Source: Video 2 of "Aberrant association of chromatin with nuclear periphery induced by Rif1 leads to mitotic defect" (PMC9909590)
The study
The authors study how Rif1, a regulator of replication timing that also binds telomeres, affects growth, the cell cycle and chromatin position in Schizosaccharomyces pombe, mainly by overexpressing it.

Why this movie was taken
It is part of the description of Rif1 at its normal level, without overexpression. Living cells carry Rif1-mKO2 (shown red) and the telomere protein Taz1-EGFP (shown green), both at their own loci, with the nda3-KM311 mutation. The caption calls this file Taz1-GFP, but its signal is red, the colour the paper gives to Rif1-mKO2; which protein is shown is therefore unsure, with Rif1-mKO2 more likely. One panel: a field of many cells in a gridded box, with no cell outline marker. Spinning-disk images, 41 planes 0.2 µm apart, deconvolved and shown as maximum projections. Stated interval 2 min, for 2 h; the printed clock advances to only 58 s over 59 frames, so it probably counts frames. Scale bar appears to read 7 µm.

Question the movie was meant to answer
How is the tagged protein distributed in the cells, and does this change over time?

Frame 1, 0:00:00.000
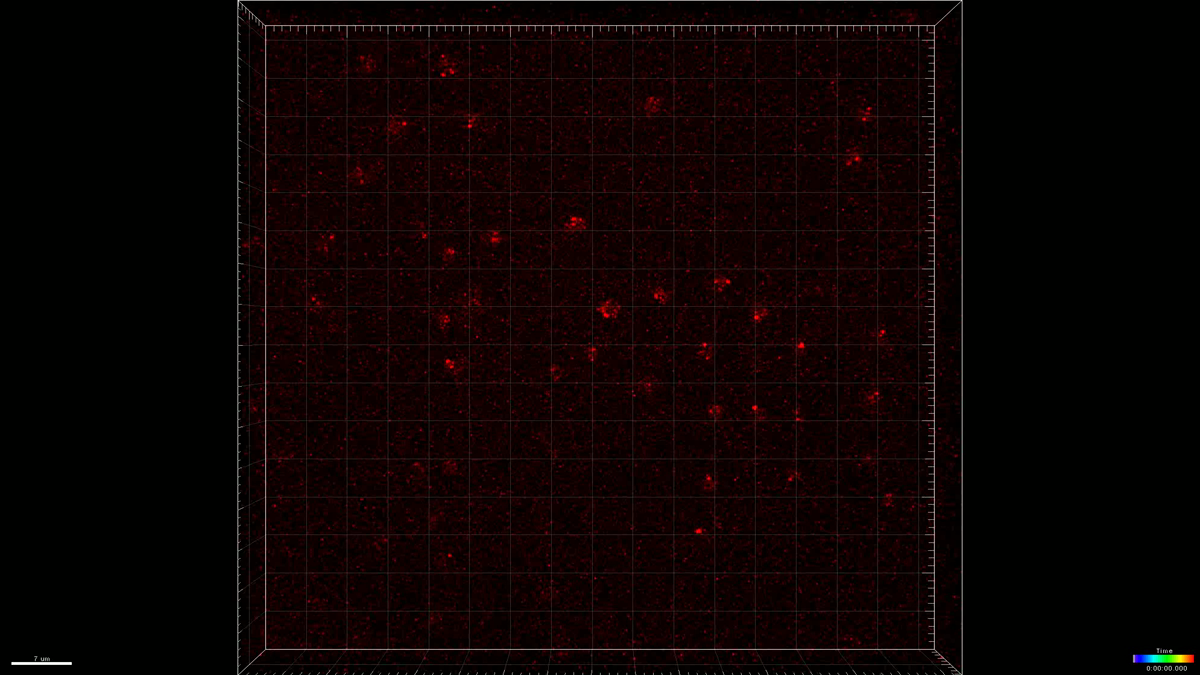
Most patches of signal are single fission yeast nuclei carrying tagged protein at its native level, almost certainly Rif1-mKO2. The merged recording of the same field puts this signal in its Rif1 channel, and the companion file shows sharp telomere spots with little haze, as expected of Taz1. In other work, Taz1 recruits Rif1 to chromosome ends (PMC4811881). Rif1 also binds near late and dormant origins (PMC6565636), where it brings in PP1 phosphatase to oppose the kinase that fires them, so those regions replicate late. The three chromosomes usually gather their ends into one to three clusters at the nuclear periphery in interphase (PMC10662949). The nda3-KM311 β-tubulin mutation blocks spindle assembly in the cold, but nothing here yet shows whether the block is on. The movie asks whether this distribution holds over about two hours.

At the start, Rif1 is concentrated in some tens of scattered nuclei. Many patches are about 2 µm across and hold one to three bright foci within a weaker granular haze. About nine in ten Taz1 spots carry Rif1, so the main foci are telomere clusters; the haze, which Taz1 largely lacks, would fit Rif1 along chromosome arms or free in the nucleoplasm, though noise contributes. A few nuclei show almost only one compact spot, perhaps from tighter clustering. The projection cannot show whether foci touch the envelope.

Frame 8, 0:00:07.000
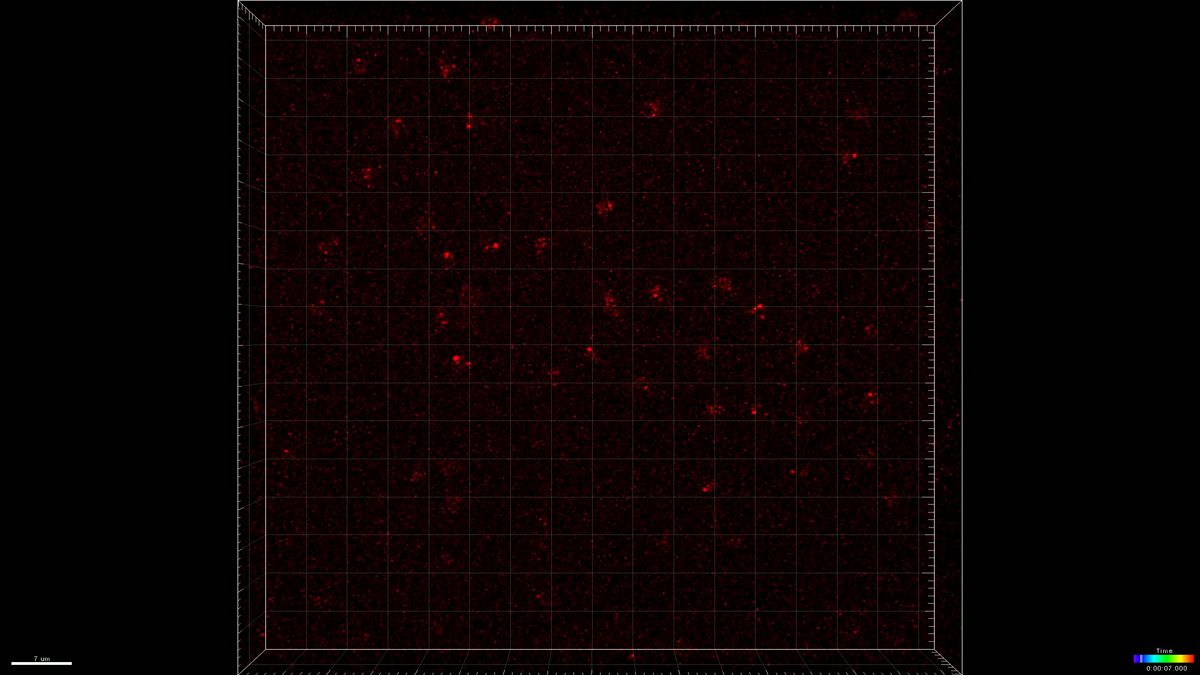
Two nuclei have divided and a third is starting, so the cold-sensitive tubulin block is not holding these cells. Near the middle of the field, one nucleus draws its foci into a short row, stretches, and separates into two granular patches about 3, then 6.5, then 8.4 µm apart, where they hold. That path fits anaphase spindle elongation. One frame's gain of over 3 µm is about 1.7 µm/min at the stated interval, faster than the ceiling of about 1.1 to 1.2 µm/min reported for spindle elongation in another strain (PMC6391065); chromosome movement toward the poles or a warmer culture might add to it. Each daughter is weaker than the parent, but together they keep roughly 80 to 95% of its Rif1 signal, much as undividing neighbours do, so the protein is mainly shared out with the sister chromatids.

Lower down, the compact spot loosens, stretches and gives two faint patches about 8 µm apart. The companion Taz1 recording shows the same separation, so this is a second division and the tight spot came just before mitosis. A second central nucleus loses its sharp foci and lengthens to about 3 µm, probably early anaphase.

Elsewhere, nuclei keep the foci-plus-haze pattern. Foci shift and vary in brightness, probably through telomere movement and noise.

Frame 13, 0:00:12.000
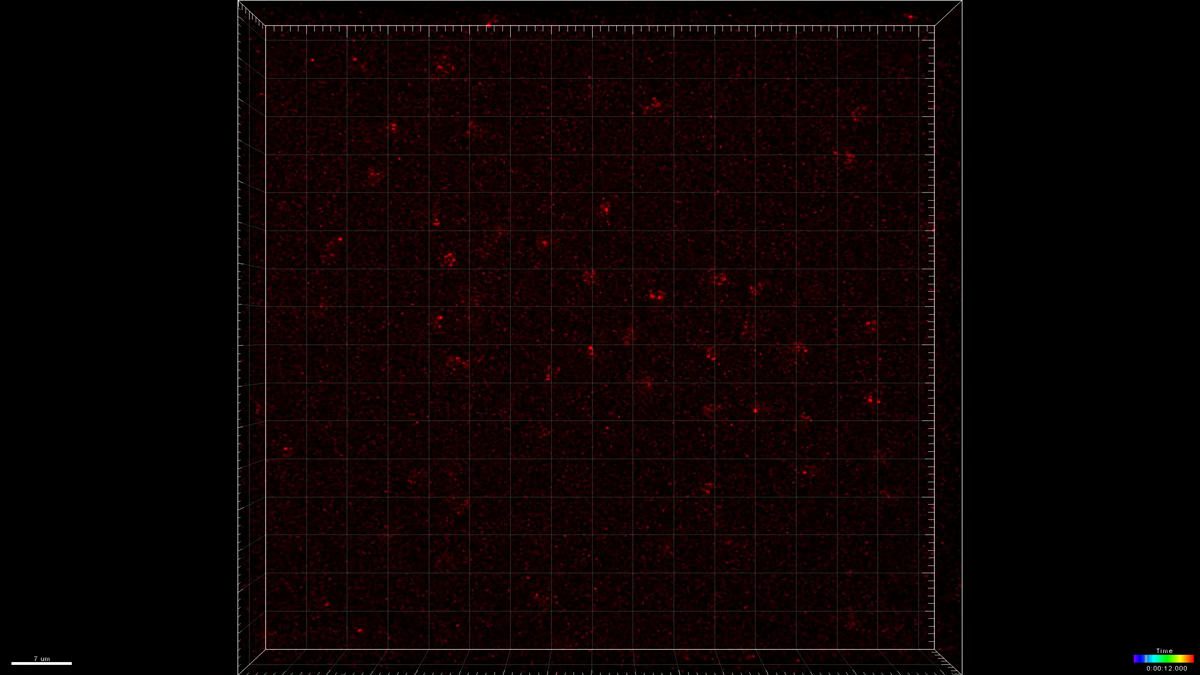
Two more nuclei divide, so mitosis is proceeding in several cells of this population. The second central nucleus, already lengthened at the last note, becomes two patches one frame later. They go from about 4 to 8 µm apart over three frames, roughly 6 min at the stated interval, then gain little more and end near 9 µm, as expected when anaphase spindle elongation ends. Their combined signal stays close to the parent's.

To its right, a nucleus with bright foci loses their brightness, stretches, and now forms two weak patches about 5 µm apart, probably mid-anaphase. Just before it stretches, the companion Taz1 recording shows its roughly four bright telomere spots becoming seven or more dimmer ones. In other fission yeast work, Taz1 spots rise to about six in metaphase as clusters disperse and exceed six as sister telomeres part (PMC10662949). The dimming of Rif1 foci therefore mainly reflects telomeres coming apart. A third nucleus, upper left of centre, also fades into a faint, elongated haze, but its division is not yet clear.

The earliest daughters of the central division already show small foci, so some protein stays on, or returns to, chromatin soon after separation. Most other nuclei keep the foci-plus-haze pattern.

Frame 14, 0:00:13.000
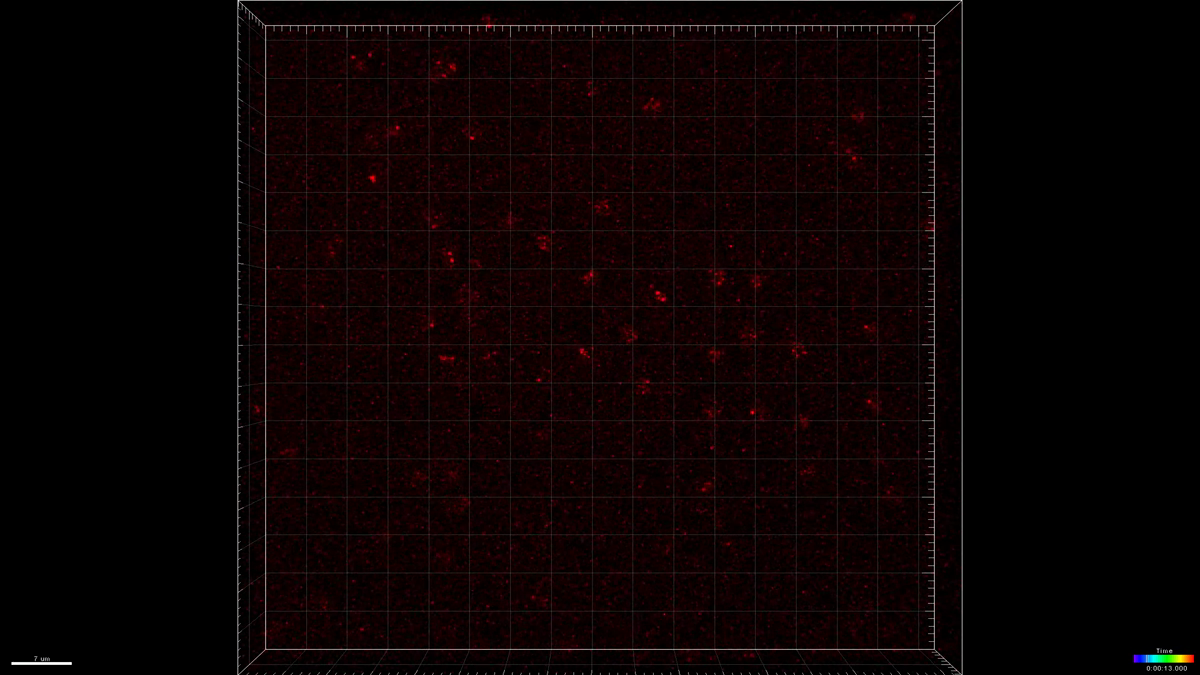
The faint nucleus upper left of centre is now clearly in mid-anaphase. Its elongated haze resolves into two weak patches that move from about 3 to 6 µm apart on either side of the old nuclear position, and Taz1 in the companion recording parts along the same line. Both halves lack strong foci, as expected while telomeres are scattered on separating chromatin. A larger hazy body just below the nearer half was there from the start and is not one of the daughters.

The pair right of centre also continues through anaphase, from about 5 to 6.5 µm.

Left of centre and lower, another nucleus enters anaphase. Its loosely spread foci become a short, tight row, and a smaller patch lies about 5 µm along the same axis. Both patches carry Taz1 spots, so two sister sets are likely; unequal brightness could mean they lie at different depths.

Nearer the upper left, one nucleus goes from a haze with foci to a single compact spot. Telomere clustering before mitosis could do this, but one frame cannot exclude flicker. Most other nuclei keep their pattern.

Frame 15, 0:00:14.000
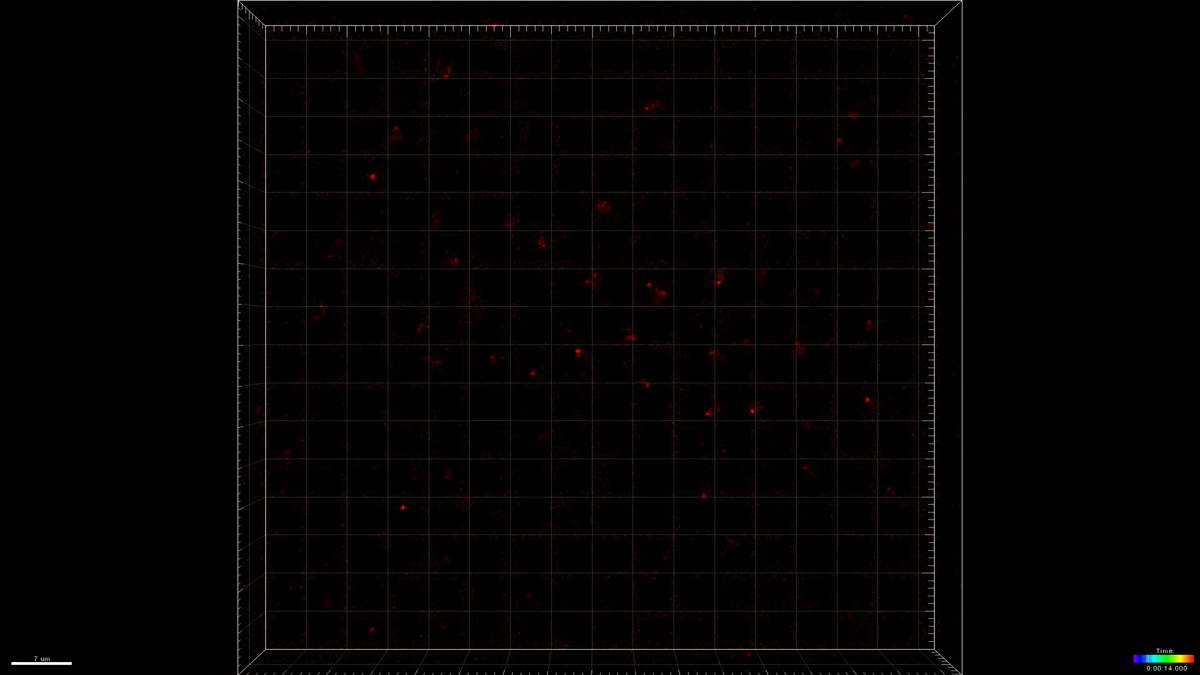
Three anaphases are now advancing side by side. The nucleus left of centre is more clearly dividing: last frame's tight row has become a softer patch and moved outward, so it and its partner are about 7 µm apart, up from about 5 µm. The two are similar in brightness, which fits sister chromatin sets carrying similar shares of Rif1 on an elongating spindle. The row's loss of sharp foci probably reflects telomere declustering.

The pair upper left of centre goes from about 6 to 7 µm and the pair right of centre reaches about 8 µm, so both spindles are probably near full length. The upper-left daughters remain diffuse, so strong telomere clusters have not visibly re-formed there.

The compact spot nearer the upper left persists, so flicker is less likely; it could be clustering before mitosis or a stable interphase cluster. Background speckle drops across the whole field, so weaker haze elsewhere cannot be read as protein loss. Most other nuclei keep recognisable foci or haze.

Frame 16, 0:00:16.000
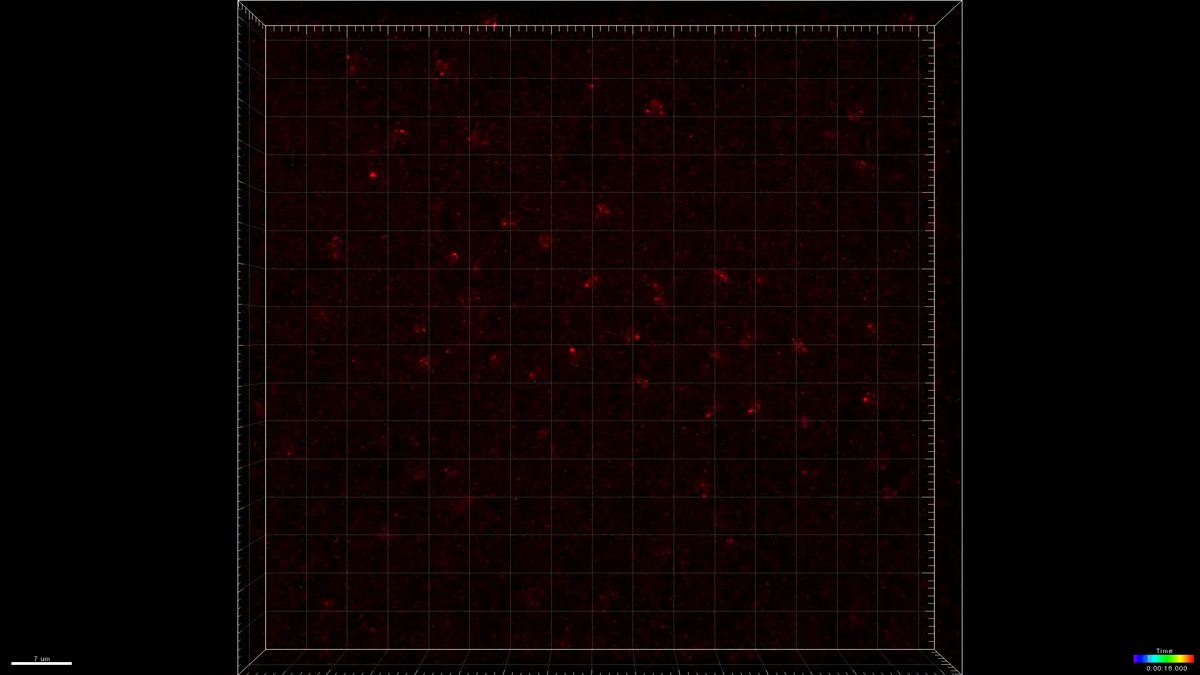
The dividing nucleus left of centre appears to be finishing anaphase. Its two chromatin sets move from about 7 to about 8 µm apart, a smaller gain than before, mainly because the outer set moves farther out. Slowing near the 8 to 9 µm reached by the earlier divisions suggests that its spindle is nearing full length. The outer set now shows small foci, which would fit telomeres regrouping or Rif1 reloading onto chromatin.

The pair upper left of centre stops separating at about 6.5 to 7 µm. Its right-hand daughter now has a clear bright Rif1 focus where it was diffuse, but the companion Taz1 recording shows no matching bright spot, so flicker or Rif1 away from telomeres fits better than reclustering. Its sister is faint but still present. Speckle rises again across the whole field, so neither that faintness nor stronger haze elsewhere can be read as a change in protein amount.

The compact spot nearer the upper left persists without splitting, so its place in the cell cycle remains unresolved. Most other nuclei keep foci within haze.

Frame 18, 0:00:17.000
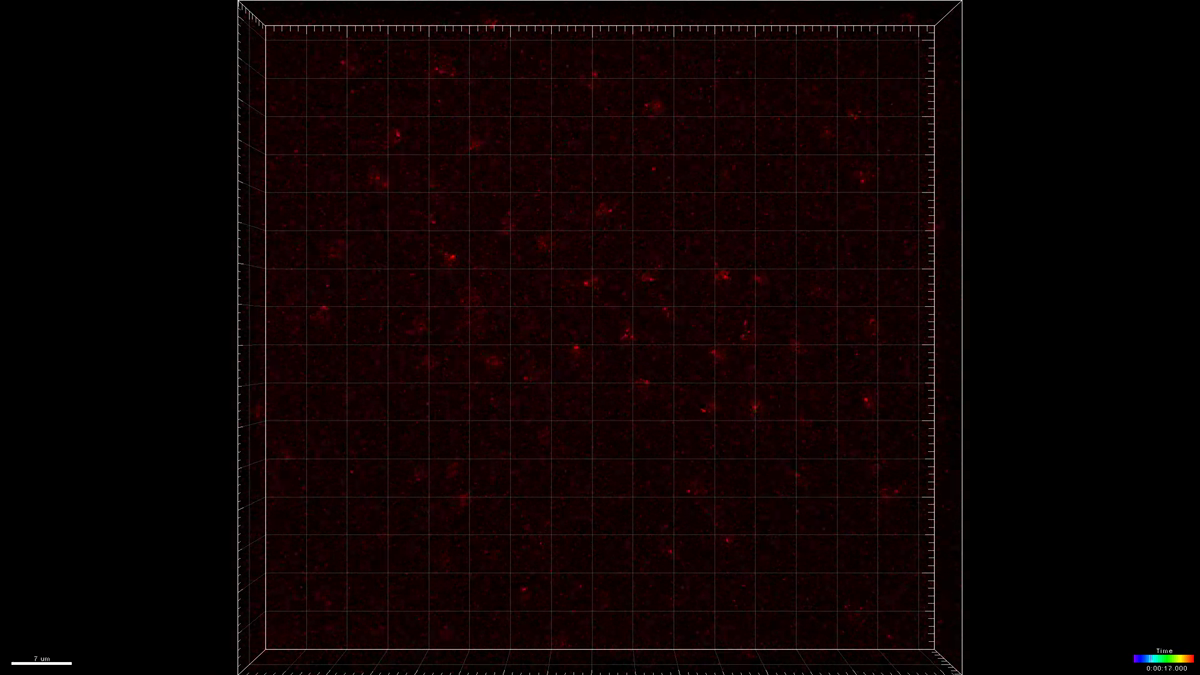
A nucleus near the middle of the field has probably entered anaphase. Its foci, already strung out in a row about 1.5 µm long, first stretch along that line and then separate into two patches about 4 µm apart. The speed and axis fit sister chromatin pulled apart by an elongating spindle, but one frame of clear separation is not yet proof.

The compact spot nearer the upper left stays tight for one more frame, then opens into a weaker haze with small foci about a nucleus wide. Loss of tight telomere clustering could explain this; so could mitotic chromatin loosening at anaphase onset, since no daughters have separated yet.

Left of centre, the dividing pair holds near 8 µm, so elongation has probably ended. The outer set's foci and the bright focus in the right-hand daughter upper left of centre have not lasted, so my suggestion of early telomere reclustering there is weakened; focus flicker now seems at least as likely.

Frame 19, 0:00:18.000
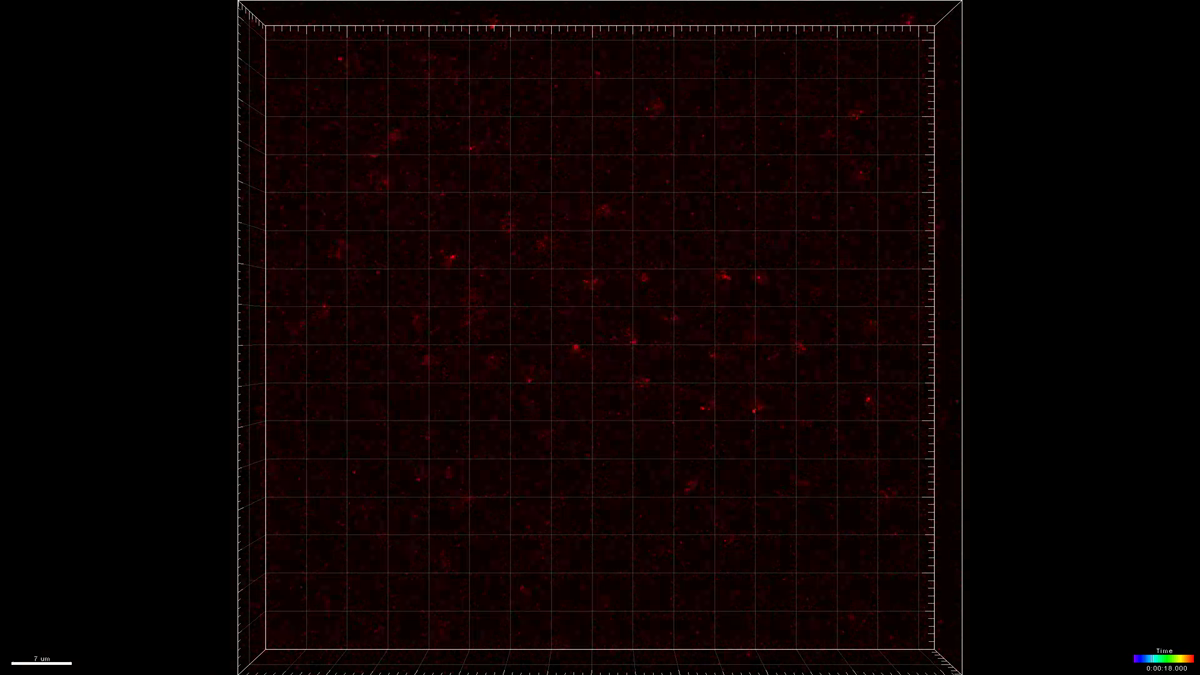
The proposed anaphase near the middle of the field continues, so this is now convincingly a division. Its patches go from about 4.4 to 5.8 µm apart along the same axis, and Taz1 spots in the companion recording separate with them. The gain is smaller than the largest single-frame gains in earlier divisions, so this spindle may be shorter or slowing.

To its right, a nucleus loses two sharp foci and leaves only a faint, broad haze. It is the lower daughter of the earlier division right of centre, so a new mitosis is not expected so soon; Taz1 spots remain at its site, so the Rif1 signal there has dimmed or flickered without its telomere clusters vanishing. In the upper left, a nucleus with a strong Rif1 focus also becomes diffuse while its Taz1 spot stays, which points the same way.

Speckle falls across the whole field, so the weaker haze does not show protein loss. A compact focus just left of centre and several bright foci to the right persist, consistent with stable telomere clusters in non-dividing cells.

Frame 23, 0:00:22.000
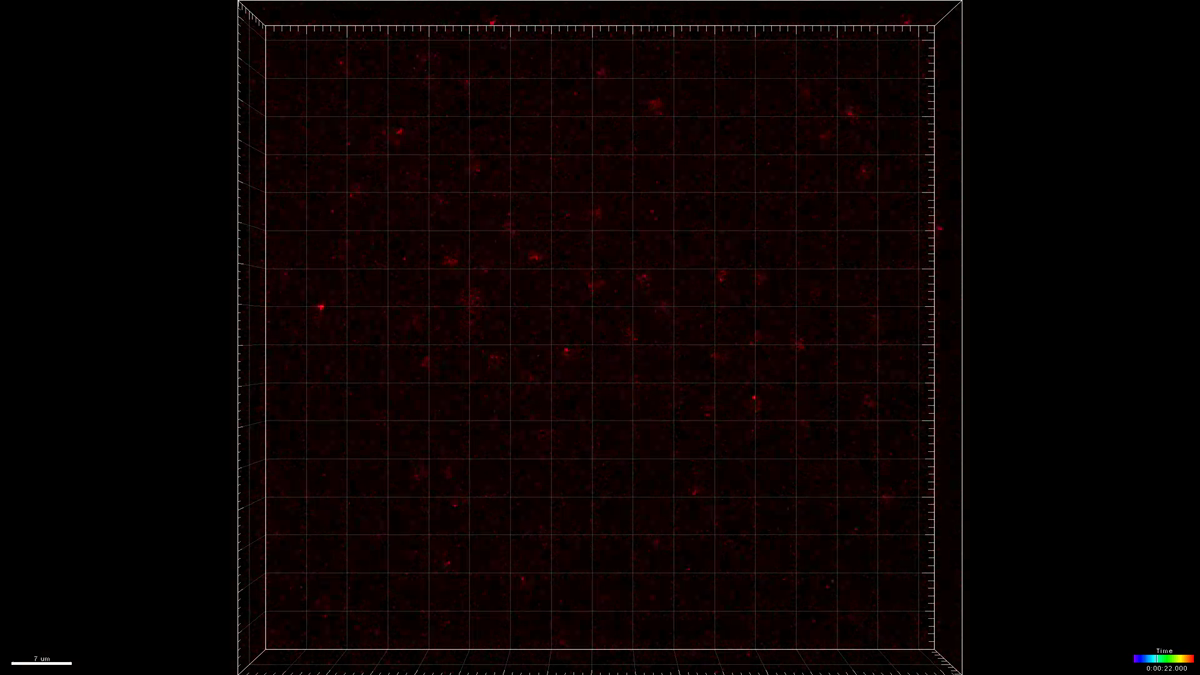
A nucleus at the left edge of the cell group gathers its Rif1 into one tight focus. It starts as a weak spot beside haze; the haze thins while the spot sharpens, and after four frames (about 8 min at the stated interval) the spot is the brightest in the field. Taz1 forms one spot at the same place, so its telomeres are gathered together there. The tight spot near the bottom gave two daughters early in the movie, so this nucleus may be approaching mitosis, but a stable interphase cluster remains possible.

The dividing pair near the middle peaks at about 6 µm and then draws back to about 4 µm while foci re-form in both halves. Daughter nuclei relaxing toward each other once the spindle is gone would explain this better than unrelated neighbours would. In the upper left, the nucleus that opened from a compact spot fades at its old site, and faint patches appear on either side, under 6 µm apart, perhaps its anaphase.

Left of centre, one broad body keeps a granular haze. It carries no Taz1 spots of its own, so it may be a dying or autofluorescent cell, not a nucleus with dispersed Rif1. The compact focus below and to its right persists despite drifting about 1 µm.

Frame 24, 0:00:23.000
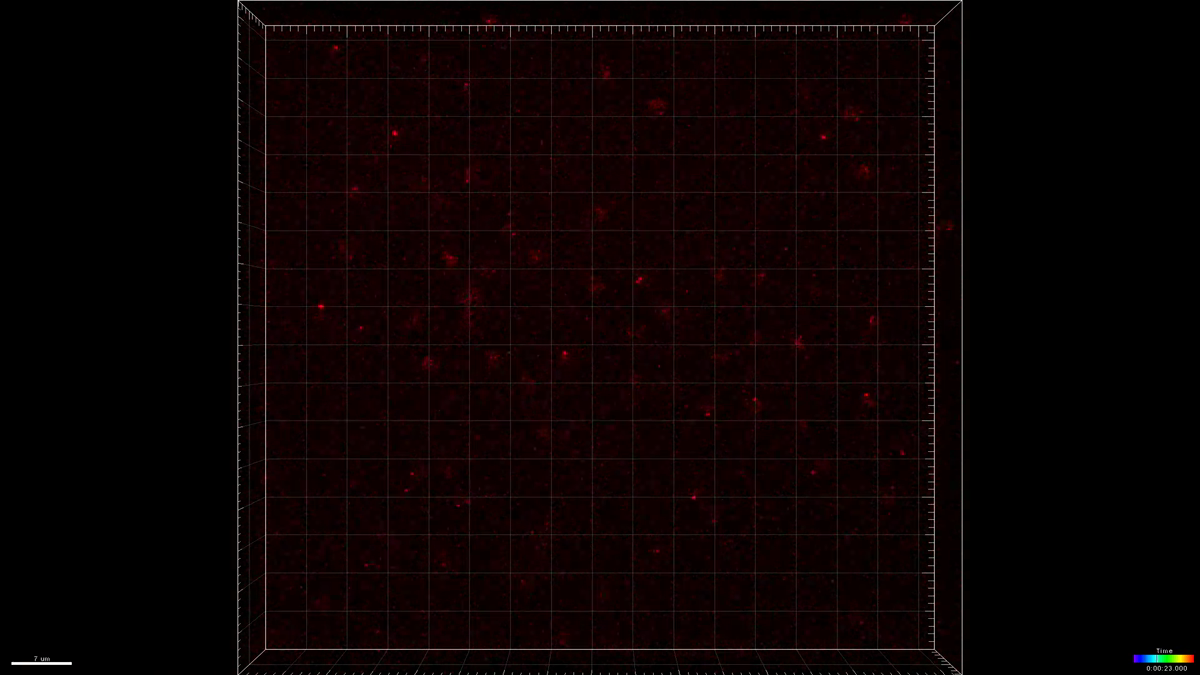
The nucleus at the left edge keeps its Rif1 in one tight focus, which neither opens nor splits. This supports stable gathering of telomeres over flicker, but does not yet separate interphase clustering from preparation for mitosis. The compact focus just left of centre also persists, as expected for a stable telomere cluster.

In the upper left, the two faint patches flanking the opened compact spot's old position move from under 6 to about 7.5 µm apart, with Taz1 specks in each. This fits late anaphase, so that tight spot probably preceded mitosis.

Other nuclei change in opposite directions. In the upper left and upper right, two nuclei go from haze with weak foci to a single sharp spot, and the upper daughter of the division near the middle now shows a bright close pair of foci. Meanwhile a nucleus left of centre and another right of centre lose their bright Rif1 foci and leave only faint haze. Telomeres coming together or apart could do this, as could foci turning or overlapping in the projection. Because these are single-frame changes, flicker remains possible.

